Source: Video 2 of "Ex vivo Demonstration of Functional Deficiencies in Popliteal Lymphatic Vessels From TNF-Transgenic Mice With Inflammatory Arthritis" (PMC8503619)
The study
The authors remove popliteal lymphatic vessels from wild-type and TNF-transgenic male mice, cannulate them on two glass micropipettes at 37°C, and measure spontaneous contractions at set pressures, with or without a nitric oxide synthase inhibitor.

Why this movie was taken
It is one of three example movies (wild-type, Expanded, Collapsed). By file order this should be the Expanded one: a vessel from a 4–5-month-old TNF-transgenic mouse whose draining lymph node was enlarged on ultrasound. The file has no caption and the frames do not name the genotype; the movie appears to be without inhibitor. Top: transmitted-light view, no fluorescent marker, of a vessel segment cut to contain a single valve, with a clock (minutes of the recording, and seconds from 0 to 67). Bottom: plots against time of input and output pressure (Pin, Pout; both about 3 cmH2O) and of tracked inner diameter in µm. Camera rate 30 Hz; no scale bar.

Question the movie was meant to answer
How does the isolated vessel's diameter change over time at constant pressure, how strongly and how often?

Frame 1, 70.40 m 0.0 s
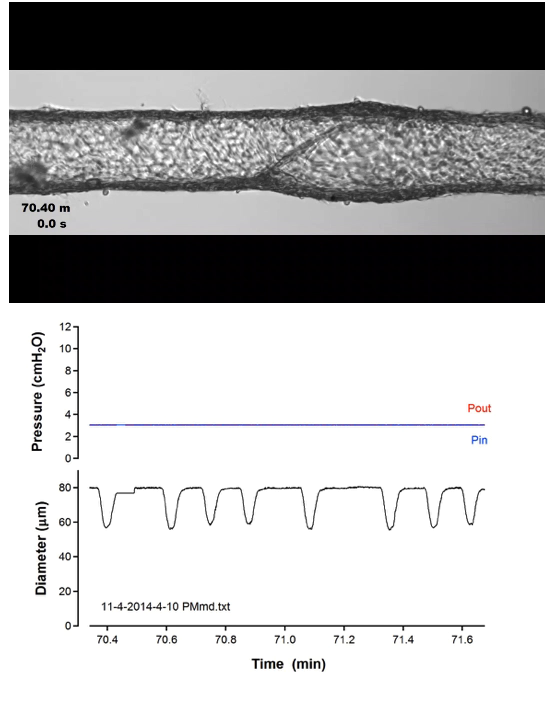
This is a popliteal collecting lymphatic, a small pump whose wall muscle normally squeezes lymph toward the node. Endothelium lines the lumen, and lymphatic muscle cells around it probably account for much of the dark band along each edge. From other work, spontaneous depolarisation in the muscle opens L-type calcium channels, without which mouse lymphatics do not contract (PMC6952455), and the calcium entry drives a brief, propagated contraction; flow-induced endothelial nitric oxide tempers this rhythm. The oblique line crossing the lumen is a valve leaflet, and the wall bulges into a sinus beside it, probably on the downstream side. Valves stop ejected lymph from flowing back.

With Pin and Pout both held near 3 cmH2O, no pressure gradient drives flow, so rhythmic diameter changes reflect the muscle's own pacemaking and force. The experiment asks whether inflammation in this probably Expanded-stage vessel has weakened either one.

The vessel is pressurised and spontaneously active: the complete trace shows eight contractions from about 80 to 56–59 µm, roughly six per minute at uneven intervals. The clock falls on the first trough, yet the lumen is wide and the wall bands thin, more like a filled than a contracted vessel, so image and trace may not be aligned. The flat step soon after that trough is probably a tracking dropout rather than a pause in relaxation.

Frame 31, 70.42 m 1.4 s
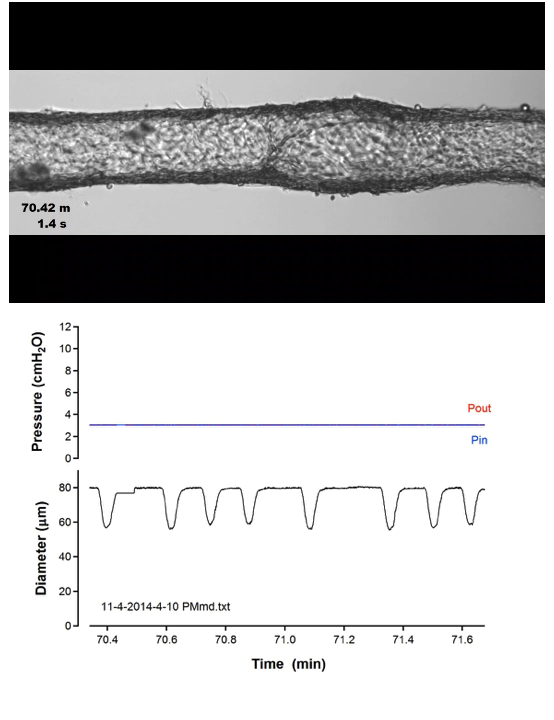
The lymphatic muscle begins a contraction, and the tube downstream of the valve moves first. Its wall starts to draw in between 0.6 and 0.9 s, while the sinus entrance and the tube just upstream of it briefly widen by 1–2%. The upstream tube follows within a step or two of the clock, and by 1.4 s its lumen is a tenth to a fifth narrower. The wall band thickens as the lumen shrinks, as expected when circumferential muscle cells shorten around a wall of nearly constant volume. With Pin and Pout still flat, a muscle-generated contraction explains this better than a fall in filling pressure. Calcium entry after a spontaneous action potential is the probable trigger.

The small early swelling at the valve is probably fluid pushed back from the contracting downstream tube. The valve leaflet, straight and oblique at rest, is now bowed, and a second short line meets it near the commissure. Displaced fluid may have pushed on the leaflets, or the narrowing wall may have slackened or tilted them; flow direction and closure remain unresolved.

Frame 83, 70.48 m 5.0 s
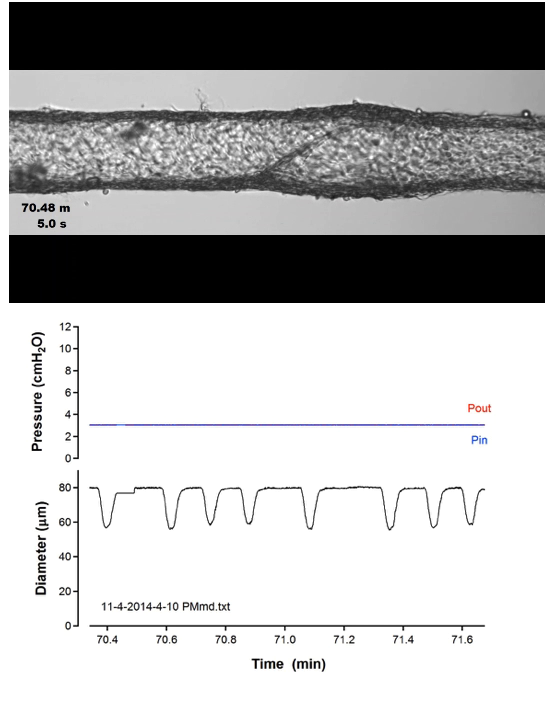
The lymphatic muscle completes its contraction and relaxes. The tube upstream of the valve is narrowest around 1.9 to 2.7 s, when its lumen is roughly a quarter to a third narrower than at rest, a depth similar to the trace's 80-to-57 µm dips. It widens quickly through 3.4 to 3.9 s and is nearly full by about 4.7 s, so its cycle takes about 4 s. Relaxation probably follows calcium removal and myosin dephosphorylation, while the steady 3 cmH2O re-expands the slack wall. The tube downstream contracted first but reopens later, and is still clearly narrow at 5.0 s.

The valve sinus behaves differently: it keeps nearly its resting width while the tubes on both sides are narrow, then shrinks by about 6% as the upstream tube reopens. Muscle is sparser around the sinus in other collecting lymphatics (PMC10915029), which may explain the weak squeeze but not its late timing. The leaflet folds toward an upright, short fan at the sinus entrance, then straightens near 3.9 s as the upstream tube widens. Pressure held downstream of a closing valve and then released could produce both changes, although flow is not visible.

A single beat cannot yet show which dip of the trace it is.

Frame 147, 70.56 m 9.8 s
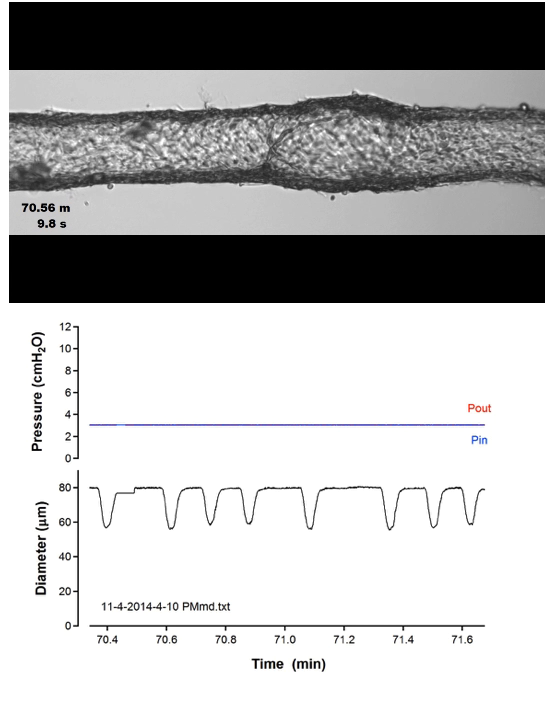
The lymphatic muscle rests, then starts another contraction. The upstream tube stays wide and the valve leaflet straight to about 9.0 s, when the tube downstream has already drawn in by about 3% and the sinus entrance has widened by 1–2%, as at the start of the first beat. By 9.8 s the tube beside the valve has narrowed clearly and its wall band has thickened. With pressure flat, spontaneous pacemaking remains the best explanation. The pause of about 5 s probably covers membrane repolarisation and slow redepolarisation to threshold, and gives the vessel time to refill between strokes.

The leaflet has bowed and lifted off its oblique resting line, as it did early in the first contraction. This repetition ties its movement to the contraction. The early swelling at the valve favours fluid pushed back from downstream over simple wall slackening, but closure is unproven.

Onsets are about 8 s apart, but the trace's first two dips are about 13 s apart. Either image and trace are offset by roughly 10 s, or the flat step hides the first filmed contraction.

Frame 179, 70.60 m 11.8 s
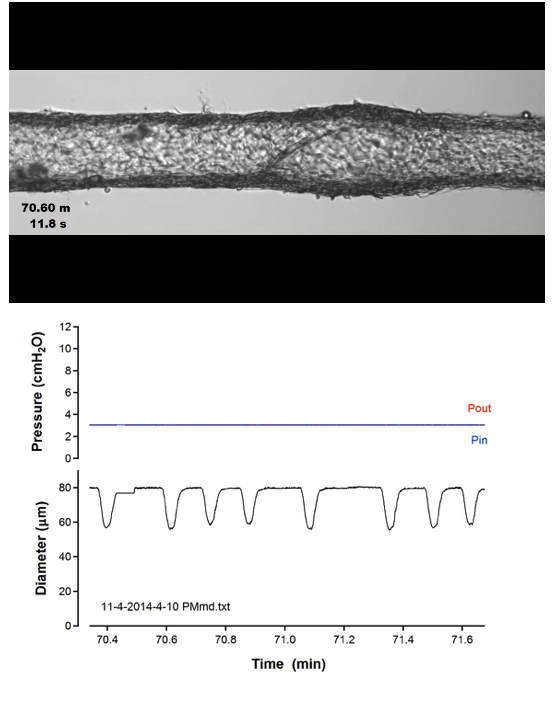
The lymphatic muscle takes its second filmed contraction through its peak and begins to relax. The tube upstream is narrowest around 10.3 to 10.8 s, its lumen roughly a quarter or more below rest, then widens from about 11.0 s. By 11.8 s it has recovered about half of the lost width. The tube downstream is still fully contracted. Calcium removal probably releases the upstream muscle first, while the steady 3 cmH2O pushes its wall out.

The valve leaflet changes state in step with this. It stays folded into an upright fan across the sinus entrance to about 11.3 s, then by 11.8 s lies as a single oblique line, probably open. The sinus keeps nearly its resting width while the leaflet is folded, and is narrower afterwards, its two walls closer together. Simple slackening of a shrinking sinus would not predict that order; fluid pushed back against a closing valve, then released upstream as that tube reopens, would, although flow is not visible.

Pressure stays flat, so this sequence needs no external pressure change.

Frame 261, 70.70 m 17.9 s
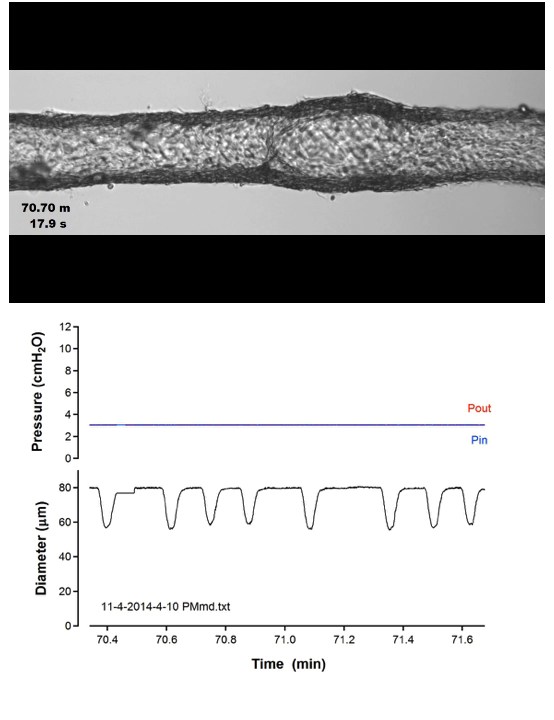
The lymphatic muscle finishes relaxing, rests, then fires again. By 13.1 s the tube upstream is nearly fully wide, while the sinus and the tube downstream keep refilling until about 15 s. At 16.6 s the whole segment is at rest. At 16.9 s the tube downstream begins to narrow as the sinus entrance swells by 1–2%, and by 17.9 s the lumen beside the valve is about a quarter narrower, with a thicker wall. A slow pacemaker depolarisation probably fills the rest, then calcium entry shortens the muscle within a second.

The valve leaflet lies straight and probably open at rest, as valves in other lymphatics tend to do without an opposing pressure. During contraction it again folds into a fan bowed toward the tube upstream while the sinus stays round. The downstream-first order fits a rise in pressure there that closes the valve this way, but flow and sealing are not visible.

Onsets now recur about every 8 s, matching trace dips two to four and supporting the roughly 10 s offset.

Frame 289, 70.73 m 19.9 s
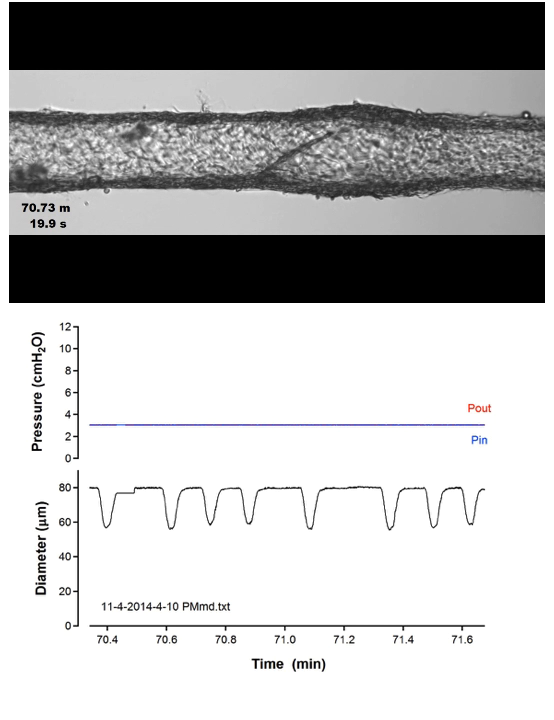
The lymphatic muscle holds its third filmed contraction, then relaxes, and the valve changes shape with it. The tube upstream is narrowest near 18.2–18.4 s, its lumen roughly a quarter or more below rest; it is widening by 19.1 s and has regained most of its width by 19.9 s. Calcium removal probably lets the muscle yield to the steady 3 cmH2O, restoring the filled state for the next stroke. The tube downstream is still contracted at 19.9 s.

While the tube is narrow, the valve leaflet bows toward it and the sinus holds close to its resting width, standing out as a bulge between narrowed tubes. As the upstream tube refills, the sinus shrinks by about 5% and the leaflet unfolds from its base on the wall into a straight oblique line. The sinus and upstream tube thus move in opposite directions during relaxation, which favours pressure held downstream of a probably closed valve, then released as the upstream muscle relaxes. Late shortening of sinus muscle could also contribute, and flow and sealing remain unseen.

The roughly 10 s offset predicts the next contraction after a longer pause, near 29–30 s.

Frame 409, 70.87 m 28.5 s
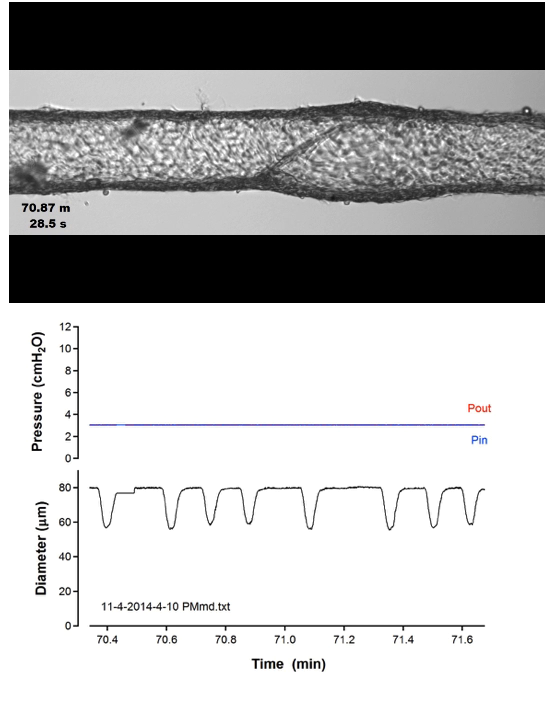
The lymphatic muscle finishes relaxing and then stays quiet. The tube upstream reaches its full width by about 21.5 s; the sinus and the tube downstream, later to reopen, follow by about 23–24 s. Everything then holds steady through 28.5 s, so the steady 3 cmH2O has filled the segment to its resting limit. The rest of the pause adds no visible filling, so it lowers pumping frequency without loading the vessel further. More than 10 s have now passed since the last contraction began, so the rhythm is irregular even at constant pressure. Slower or failed pacemaker depolarisation, perhaps under nitric oxide, is a plausible cause.

The main leaflet stays straight and oblique, with a fainter line diverging from its base along the sinus, consistent with an open valve.

The trace supports the roughly 10 s offset: the clock now sits near its fourth trough while the vessel is wide.

The sinus's shrinkage at 19.9 s was transient and it has re-expanded, so it probably reflects release of trapped fluid, late sinus muscle tension, or both.

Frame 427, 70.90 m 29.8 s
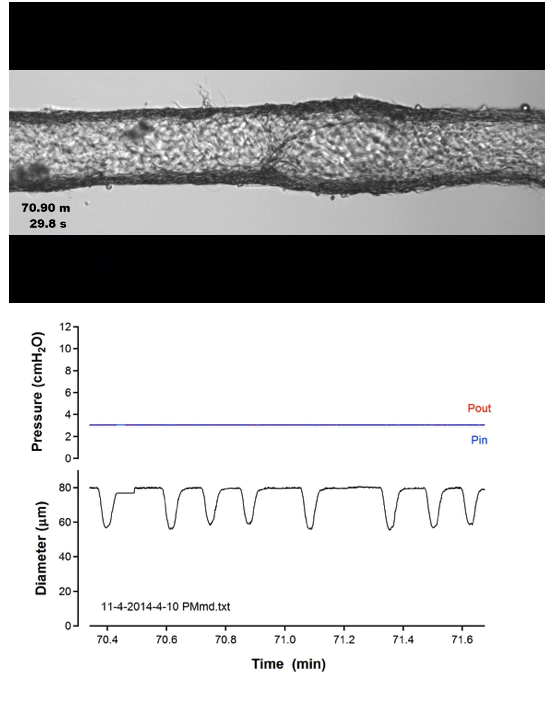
The lymphatic muscle ends its long rest and starts the fourth filmed contraction. The wall stays relaxed through about 29.0 s. At 29.3 s the tube downstream of the sinus has begun to narrow, while the sinus entrance and the tube right beside it widen by 1–2%. By 29.8 s all parts are narrowing, but unevenly: the lumen further upstream is down by a tenth or more, while the stretch just upstream of the valve has lost less than a tenth. The gap since the last onset is about 12 s, matching the trace's fourth-to-fifth dip and strengthening the roughly 10 s offset. At about one and a half times the earlier 8 s interval, it fits slowed pacemaker depolarisation better than one skipped beat.

The leaflet stays straight as narrowing starts, then bows upstream within about 0.5 s while the sinus remains round. The tube downstream again leads, probably by excitation passing upstream through gap junctions between muscle cells; in other mouse popliteal lymphatics at equal pressures, contractions start more often at the downstream end and travel at 7–8 mm/s (PMC7600536). Fluid pushed back by the downstream tube probably swells the valve region, delays its narrowing and pushes the leaflet back. The start site, flow and valve closure remain unresolved.

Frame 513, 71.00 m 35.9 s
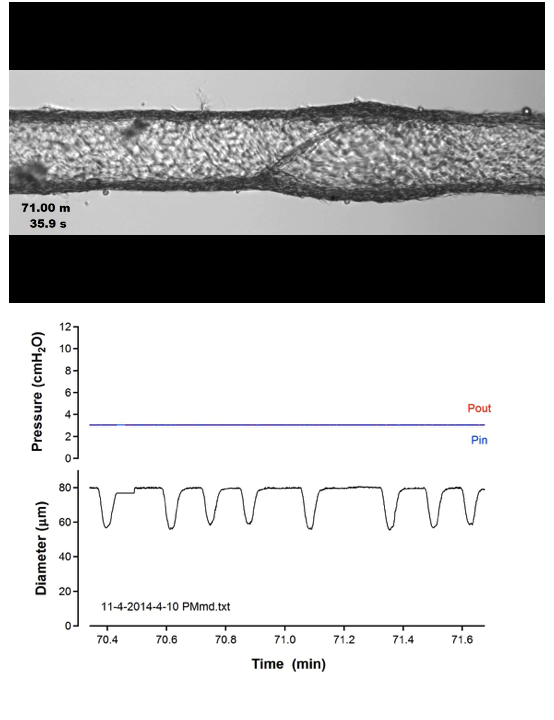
The lymphatic muscle completes its fourth filmed contraction and returns to rest. At 30.8 s the tube upstream is near its narrowest, roughly a quarter to a third below rest, so the longer preceding pause has not obviously weakened the stroke. By 31.8 s it is already widening, and it is close to full by about 33 s. Calcium removal probably ends the contraction, and the steady 3 cmH2O reopens the wall. The tube downstream stays contracted until about 32.5 s and is nearly full only by 35 s.

At peak contraction the sinus keeps close to its resting width, so it bulges between narrowed tube on both sides, and the leaflet is folded into a fan bowed upstream. As the upstream muscle relaxes the leaflet straightens; the sinus is narrowest, by about 6%, near 32.4 s and then refills by about 35 s. This repeats the previous cycle and again suggests that a probably closed valve holds pressure downstream, then reopens.

By 35.9 s the whole wall is quiet, probably while the pacemaker slowly redepolarises. The roughly 10 s offset predicts the next onset near 45–46 s, whereas closely aligned records would put it near 39–41 s.

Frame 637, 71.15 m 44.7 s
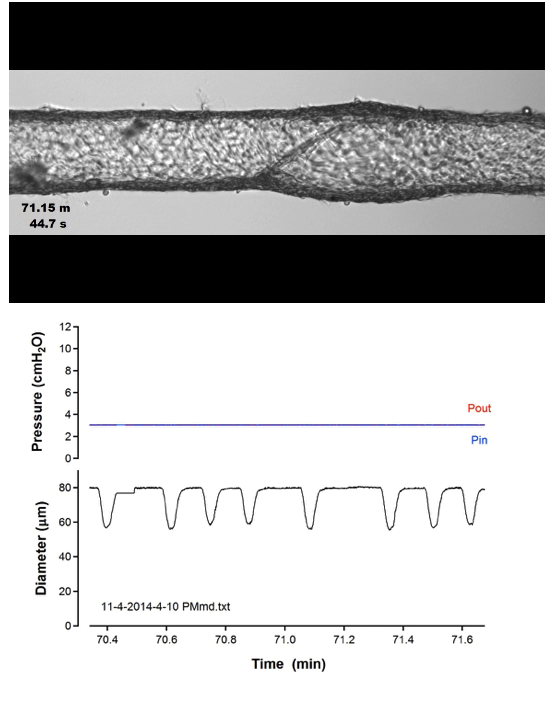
The lymphatic muscle stays relaxed through the whole interval, with the tube and valve sinus at full width and no inward movement of the wall by 44.7 s. More than 15 s have passed since the last contraction began, the longest filmed rest so far. Resting calibre does not visibly drift, so the changing rest length probably reflects pacemaker timing rather than muscle tone. Slower depolarisation to threshold is one explanation; at about twice the usual 8 s interval, a beat that failed to start or to reach this segment is another. In other lymphatics, endothelial nitric oxide slows pacing, but this vessel alone cannot show whether it does so here, or whether inflammation contributes.

The leaflet remains straight and oblique, consistent with a valve left open without a pressure gradient.

The absence of a contraction at 39–41 s, where the trace has its fifth dip, rules out close alignment and strongly supports the roughly 10 s offset, which predicts an imminent onset.

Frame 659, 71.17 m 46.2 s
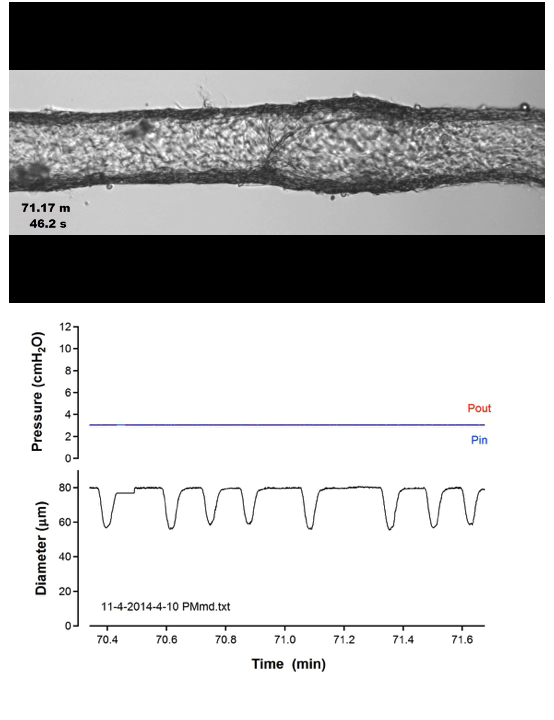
The lymphatic muscle ends its longest filmed rest and begins the fifth contraction. The wall is still essentially relaxed at 45.5 s. By 45.8 s the tube downstream of the valve sinus has narrowed by about 4%, while the sinus entrance and the tube beside it are 1–2% wider than at rest. By 46.2 s the lumen well upstream is more than a tenth narrower with a thicker wall, and the stretch right beside the valve has narrowed less. This repeats the downstream-first order of the fourth contraction, so excitation probably again spreads upstream from muscle cell to muscle cell, with pressure at the valve briefly opposing the local squeeze. The pacemaker site is outside what these frames can locate.

The leaflet goes from straight to bowed upstream between 45.8 and 46.0 s, then folds toward a fan by 46.2 s while the sinus stays round. Fluid displaced from downstream probably pushes it toward closure before much narrowing beside the valve; sealing remains unseen.

The roughly 16 s interval matches the trace's longest gap and confirms the predicted offset. Successive intervals near 8, 12 and 16 s favour variable pacemaker slowing, but a missed beat remains possible.

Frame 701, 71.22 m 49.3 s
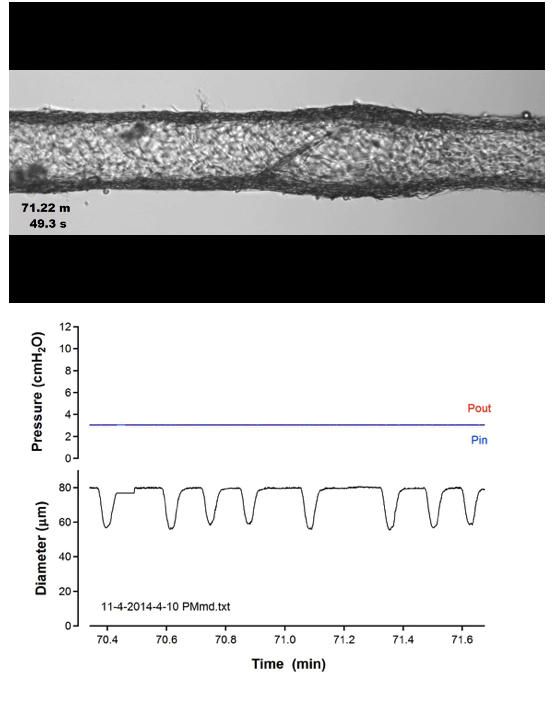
The lymphatic muscle completes its fifth filmed contraction. The tube upstream is narrowest around 46.8 to 47.8 s, with its wall thickest, then widens by 48.3 s and is close to full width by 49.3 s. Its contraction and relaxation again take about 4 s despite the 16 s interval before it, so it is mainly the rest between beats that varies. The tube downstream is still contracted at 49.3 s.

The valve leaflet is folded into a fan bowed upstream while the sinus holds close to its resting width. As the upstream tube reopens, the leaflet unfolds from its base, lies straight by 48.8 s, and the sinus narrows by about 6%. This again fits pressure held downstream of a probably closed valve, then released.

Matched to the trace with the 10 s offset, this is the sixth dip, the deepest at about 56 µm; dips after 8 s intervals reach only about 59 µm. Longer rest may let calcium channels or stores recover more fully, so extra rest may slightly enlarge the next stroke without extra filling. The difference is only about 3 µm. The next onset should fall near 54 s.

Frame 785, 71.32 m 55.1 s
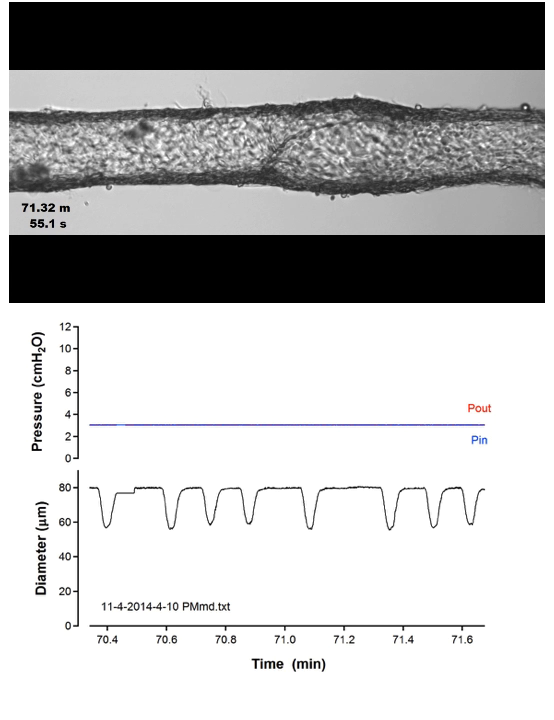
The lymphatic muscle finishes relaxing, rests briefly, then begins its sixth filmed contraction. The sinus and the tube downstream regain nearly all of their width by about 51.5 s, and the segment rests to about 54.4 s, when the downstream wall first draws in and the sinus entrance swells by 1–2%. By 55.1 s the tube on both sides of the sinus has narrowed and its wall has thickened, while the stretch right beside the valve has narrowed least. Another repeat of this pattern supports excitation usually spreading upstream past the valve, probably from a pacemaker outside the field. In other mouse popliteal lymphatics, contractions mostly start near the ends of the isolated segment (PMC7600536).

The leaflet, straight at rest, now bows upstream while the sinus stays round, again suggesting fluid pushed back toward a closing valve.

The interval of roughly 9 s matches the trace's sixth-to-seventh dips. Pacing has therefore recovered from its 16 s gap with no visible change in resting calibre or pressure, so the lengthening 8, 12 and 16 s intervals were not progressive rundown. Fluctuating pacemaker depolarisation or an occasional missed beat remains possible. The offset predicts the trace's last onset near 62 s.

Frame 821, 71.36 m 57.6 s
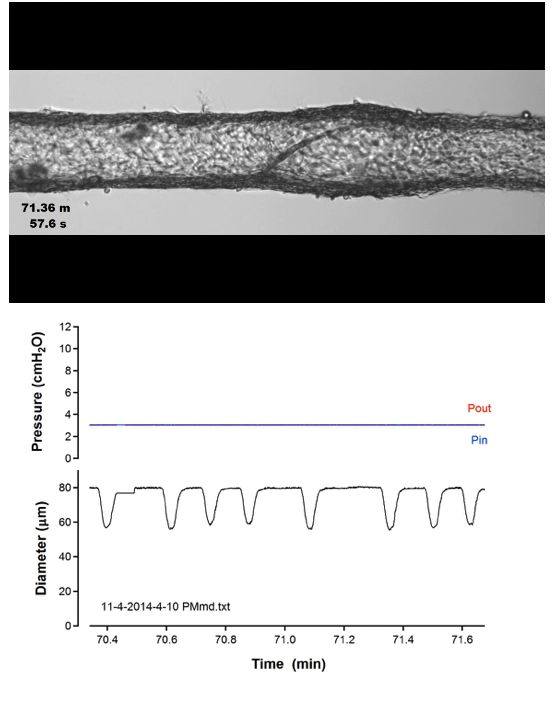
The lymphatic muscle completes its sixth filmed contraction and is well into relaxation. The tube upstream is narrow, with a thick wall, from about 55.6 to 56.4 s. It begins widening by 56.9 s and has regained more than half of the lost width by 57.6 s, so its full cycle again takes nearly 4 s. Calcium removal is the probable cause, with the steady 3 cmH2O refilling the lumen. The tube downstream has hardly begun to reopen.

The valve leaflet stays in its upstream-bowed fan while the sinus is round. It unfolds only after the upstream tube has started to reopen, reaching an oblique, nearly straight line by 57.6 s as the sinus narrows. This order fits a probably closed valve that opens once the pressure difference across it falls, although late shortening of sinus muscle could also flatten the sinus; flow remains unseen.

With the 10 s offset, this is the seventh dip, about 57 µm after a 9 s interval. That lies between the deeper dips after 12–16 s and the shallower ones after 8 s, modestly supporting stronger contraction after longer recovery.

